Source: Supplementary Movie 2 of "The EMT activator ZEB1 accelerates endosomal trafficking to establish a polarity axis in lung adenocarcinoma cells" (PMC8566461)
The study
The authors ask whether ZEB1, a transcription factor that activates epithelial-to-mesenchymal transition, affects how lung adenocarcinoma cells take up and transport proteins in vesicles. They compare cells with different ZEB1 levels using labelled cargos, including transferrin, which binds its receptor and is internalised.

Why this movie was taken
It follows transferrin tagged with pHrodo, a dye whose signal increases as the pH around it falls, so it reports acidity inside vesicles. The live cells are 393P, an epithelial mouse lung adenocarcinoma line, carrying empty vector (left) or made to express ZEB1 (right), pulsed with 25 µg/ml tagged transferrin. Top panels: the dye, apparently in inverted contrast (dark signal on white). Bottom panels: transmitted light, showing cell boundaries. The red arrowhead was added by the authors. Confocal time-lapse, one image per minute for 20 min; the printed clock runs from 00:00:00 to 00:20:00. Scale bar 15 µm according to the movie description. The description calls the dye pHrodo Red; the main text says pHrodo Green.

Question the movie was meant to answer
How does the pHrodo-transferrin signal behave over time, and where in the cell, with and without added ZEB1?

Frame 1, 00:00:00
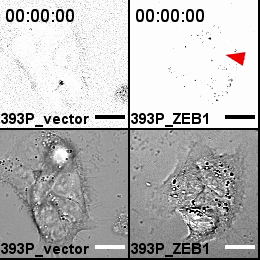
These lung adenocarcinoma cells take up transferrin by a well-known route. In other cells, the transferrin receptor carries it through clathrin-coated pits into early endosomes, where the V-ATPase lowers the pH to about 6 and iron is released. Receptor and iron-free transferrin then recycle to the surface within minutes, directly or through perinuclear recycling endosomes. pHrodo makes the acid part of that loop visible: a vesicle should gain signal as it acidifies and lose it if it returns to neutral pH or fuses with the plasma membrane. The experiment asks whether ZEB1 changes this cycle.

At the clock's start, the ZEB1-expressing cells already hold dozens of separate pHrodo-positive puncta, many in the peripheral cytoplasm and few across the centre. If these are transferrin endosomes, uptake and acidification began before imaging. The large refractile bodies in transmitted light are probably droplets or vacuoles, and only some lie near puncta. The vector cells, packed together with visible shared borders, show one strong cluster and little other punctate signal; a rounded cell or fragment beside them is also labelled. The vector panel's grainier background suggests different contrast scaling, so intensities cannot be compared directly. One frame cannot show direction of traffic or changing pH.

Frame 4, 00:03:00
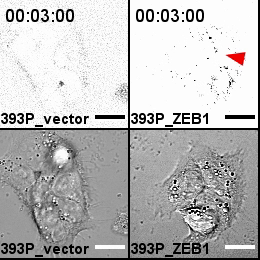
The ZEB1-expressing cells are accumulating acidic, transferrin-positive compartments: over three minutes their pHrodo puncta become more numerous and several strengthen, so the group's total signal about doubles. The clearest gain is along the flank below the arrowhead, where scattered faint puncta give way to a dense cluster, and more puncta now lie deeper in the cells, inward of and below the arrowhead. This fits continued uptake with V-ATPase-driven acidification, and the clustering probably reflects endosomes gathering or fusing. Vesicles drifting into the thin confocal plane could add some of the gain.

The population is mixed. A few puncta, such as the strong upper one, barely move, while in each of the first two minutes only about a third of the puncta are found again within a micrometre; in the third minute more of the pattern repeats. That suggests motile endosomes, but one image per minute is too sparse to follow most of them or to tell movement from acidification in place. The large refractile bodies mostly hold position, so the changing puncta are a separate, more dynamic population.

The vector cells keep their single cluster and gain no clear puncta. It weakens in the first minute, but so do the surrounding medium and the rounded cell, so this is an imaging change rather than loss of cargo.

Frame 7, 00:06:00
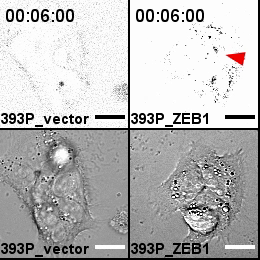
The ZEB1-expressing cells are building local concentrations of acidic, transferrin-positive endosomes, rather than gaining signal evenly. A row of puncta near the upper margin strengthens within the first minute and persists. The group inward of the arrowhead enlarges, and loose puncta deeper in the lower part consolidate into a dense patch. Ongoing delivery and acidification, with endosomes collecting at sorting or recycling sites, would explain this, though no marker identifies those compartments.

The dense flank cluster, by contrast, loosens into an elongated chain, so it was probably a reversible gathering rather than a fused compartment. On the opposite side of the group, several strong puncta give way to fainter ones. Recycling or neutralisation could do this, but so could movement out of focus.

One refractile body in the lower flank becomes a larger ring by five minutes, probably a swelling or fusing vacuole; it has no clear pHrodo signal.

The vector cells' single cluster persists, so its earlier weakening was not a sustained decline.

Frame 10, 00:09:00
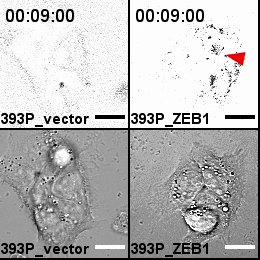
The ZEB1-expressing cells are holding acidic transferrin endosomes at two deeper gathering sites while the peripheral pool keeps rearranging. Together these sites carry about 30% of the group's signal from seven minutes on, up from under a tenth at the start. Inward of the arrowhead, the group strengthens into a compact cluster by eight minutes, then spreads by nine into short, partly radiating elements. These could be tubulating recycling endosomes or vesicles on converging microtubules, as at recycling centres in other cells, but they are close to the resolution limit. The lower patch persists and becomes denser, so both sites outlast the one-minute turnover around them.

The flank puncta bunch, then spread into branching strands, supporting the earlier reading of reversible gathering. The cell away from the arrowhead stays sparse, but a faint inner spot appears in it at eight to nine minutes.

The refractile ring keeps the size it had reached, so it did not go on swelling. Transmitted-light texture and contrast change around eight to nine minutes, so a focus or contrast shift may contribute to the latest pHrodo changes.

The vector cells still keep one cluster, without comparable build-up elsewhere.

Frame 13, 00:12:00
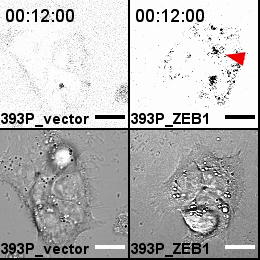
The ZEB1-expressing cells are gaining acidic transferrin signal at the inner sites and in the periphery together: the two inner sites grow by nearly half in three minutes but keep the same share, about 30%, because other regions grow too. The lower patch, elongated at nine and ten minutes, rounds up into a compact cluster by eleven. The upper group draws its radiating elements into a stronger core, so those elements were transient, as expected of motile vesicles or short-lived tubules. Cell borders seen in transmitted light place the two sites in different cells, so each could be one cell's recycling centre, probably near its microtubule-organising centre.

A smaller inner group also establishes itself below the lower cluster, over the bright rounded body. At ten minutes a strand of puncta lies between the two, which might be vesicles moving from one to the other, but neither direction nor shared cell can be read.

On the side away from the arrowhead, faint puncta double their signal and form an arc along the cell margin, around a punctum-poor interior that is probably nucleus. That cell may simply acidify its cargo later. However, borders and refractile bodies change appearance too, so a focus or contrast shift may contribute.

The flank strands break into separate puncta. The vector cells still show only their one clear cluster.

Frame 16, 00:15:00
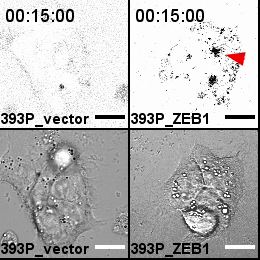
The ZEB1-expressing cells are now holding about a third of their acidic transferrin signal at two inner sites, and a third site is taking shape. Inward of the arrowhead, the ragged group changes outline from minute to minute but gains about half as much signal again, and by fourteen minutes has a dense core with short projections; the lower cluster stays compact throughout. In the cell away from the arrowhead, the faint inner spot doubles into a small cluster across the punctum-poor interior from the marginal arc. This supports the idea that the cell follows the same course later, with each cell gathering endosomes at one juxtanuclear site, probably by dynein-driven transport along microtubules.

Its marginal arc does not empty meanwhile: the upper part thins at thirteen to fourteen minutes and recovers, while the lower part gains fine puncta. Near the group's upper margin one strong patch disperses and its neighbour strengthens. The inner gains are therefore not simply paid for by the margin; new uptake or acidification must probably supply both. The flank stays well populated.

The vector cells keep their single strong cluster. Two very faint patches now stand slightly above the background, one at their free margin and one beside a signal-poor area that is probably a nucleus. They may be following the same route with far less signal.

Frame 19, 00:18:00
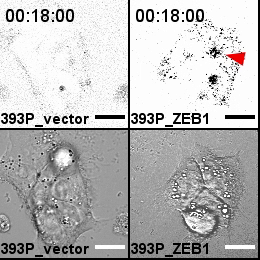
The ZEB1-expressing cells' build-up of acidic transferrin is levelling off: the group's total signal rises by less than a tenth over three minutes, after growing severalfold before, although the clusters are partly saturated and could hide some gain. Inward of the arrowhead, the dense core loosens slightly into a patchier cluster with short projections without losing signal, while the lower cluster stays compact. A recycling centre with vesicles arriving and leaving would behave this way: the site lasts while its contents turn over. Juxtanuclear late endosomes and lysosomes would fit too, since they also move both ways on microtubules (PMC9452499).

In the cell away from the arrowhead, the small inner cluster alternates, scattered at sixteen minutes, tight at seventeen and scattered again at eighteen, at a roughly steady, low signal. It is a recurrent gathering that is not growing. Its margin, by contrast, gains nearly half as much signal again, the clearest increase in this interval. New uptake and acidification could supply the margin, as could outward movement or a focus shift. The flank again forms strands, then separates into puncta.

The vector cells still hold one strong cluster; their faint marginal and inner patches persist without becoming comparable sites.

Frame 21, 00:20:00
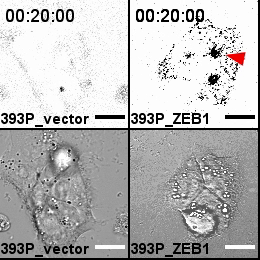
The ZEB1-expressing cells end the movie still holding acidic transferrin at both inner sites and in a populated periphery. In HeLa cells, most of a transferrin pulse has left by 20 minutes (PMC4571095, PMC3091875), so this persistence suggests continuing supply, slow recycling or diversion to later acidic compartments. Continuing supply is plausible, because the medium around the vector cells is brighter than their interiors, as if tagged transferrin were still present outside. Inward of the arrowhead, the cluster keeps a dense core with radiating projections, probably endosomes or tubules converging on a recycling centre, while the lower cluster stays compact. The apparent jump in signal in the last minute is not good evidence of acidification: specks outside the cells sharpen as well, and the vector medium fades in the same image.

In the cell away from the arrowhead, the inner puncta regroup at nineteen minutes and remain together at twenty, so this third site is weak but recurrent.

The vector cells keep one small, steady cluster, with only faint patches elsewhere. The contrast in distribution fits ZEB1 promoting transferrin uptake or retention in acidic endosomes, but a few cells with possibly different contrast scaling cannot separate uptake, acidification and slower recycling.

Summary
In other cells, receptor-bound transferrin enters endosomes, is exposed to acid and recycles to the surface. pHrodo reports the acid part of this loop. The ZEB1-expressing cells begin with scattered acidic puncta, mostly peripheral (00:00), so uptake probably preceded imaging. By 06:00 they have many more puncta and two inner gatherings in different cells. These sites rise from under a tenth of the signal to about 30% by 07:00, then keep roughly a third while inner and peripheral signal grow together. Total signal rises about tenfold and levels off after about 17:00. Meanwhile the upper site loosens and tightens, and peripheral puncta bunch and scatter, as expected of motile endosomes exchanging with recycling centres near the microtubule-organising centre. Neither that identity nor inward transport is shown directly. The cell away from the arrowhead gains a marginal arc by 12:00, which keeps strengthening, and a weaker inner cluster by 15:00, which repeatedly scatters and regroups. A smaller inner group below the lower cluster lasts from about 10:00. The vector cells keep one small, steady cluster, plus very faint patches later. Focus and contrast changed, and the jump at 20:00 is a display change.

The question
Partly. With added ZEB1, pHrodo-transferrin signal increases in many peripheral puncta and in compact inner clusters, usually one main cluster per cell as far as borders can be read (compare 00:00, 06:00, 12:00 and 15:00). It persists at 20:00 rather than draining away. With vector, strong signal stays in one cluster that was there from the start and does not grow; only faint patches emerge, at the free margin and beside a probable nucleus (about 12:00 onward). The difference in location and build-up is clear for these cells. A display drift alone would not explain the ZEB1 rise, because one strong upper punctum stays nearly constant and the pattern shifts inward, although that punctum is clipped and specks outside also increase. The cause is open: greater receptor number, faster uptake, stronger acidification or slower recycling would all fit. Panel scaling may differ, and only one small group per condition is shown.

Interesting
First, the inner clusters give strong pHrodo signal, although recycling endosomes are usually less acidic (about pH 6.4–6.5) than early endosomes (6.0–6.5) or late endosomes (5.5–6.0; PMC5566985). They could be tightly packed recycling endosomes, or transferrin diverted to late endosomes and lysosomes, which the authors favour. I am fairly sure of the clusters, unsure of their identity. Rab11 and LAMP1 co-labelling, with ratiometric pH imaging and bafilomycin, would test this.

Second, neighbouring ZEB1-expressing cells differ: two build lasting clusters while the third gathers late, weakly and in a fluctuating cluster. Different ZEB1 or receptor levels, or cell thickness, could explain it. I am moderately sure; z-stacks with per-cell ZEB1 and receptor measurements would decide.

Third, the vector cells' steady cluster may not be new cargo at all: autofluorescent granules or an older compartment would look the same, while the faint late patches may be their real uptake along the same route. Confidence is low, because the patches barely exceed the background. Untagged controls and a longer movie at matched display settings would test it.

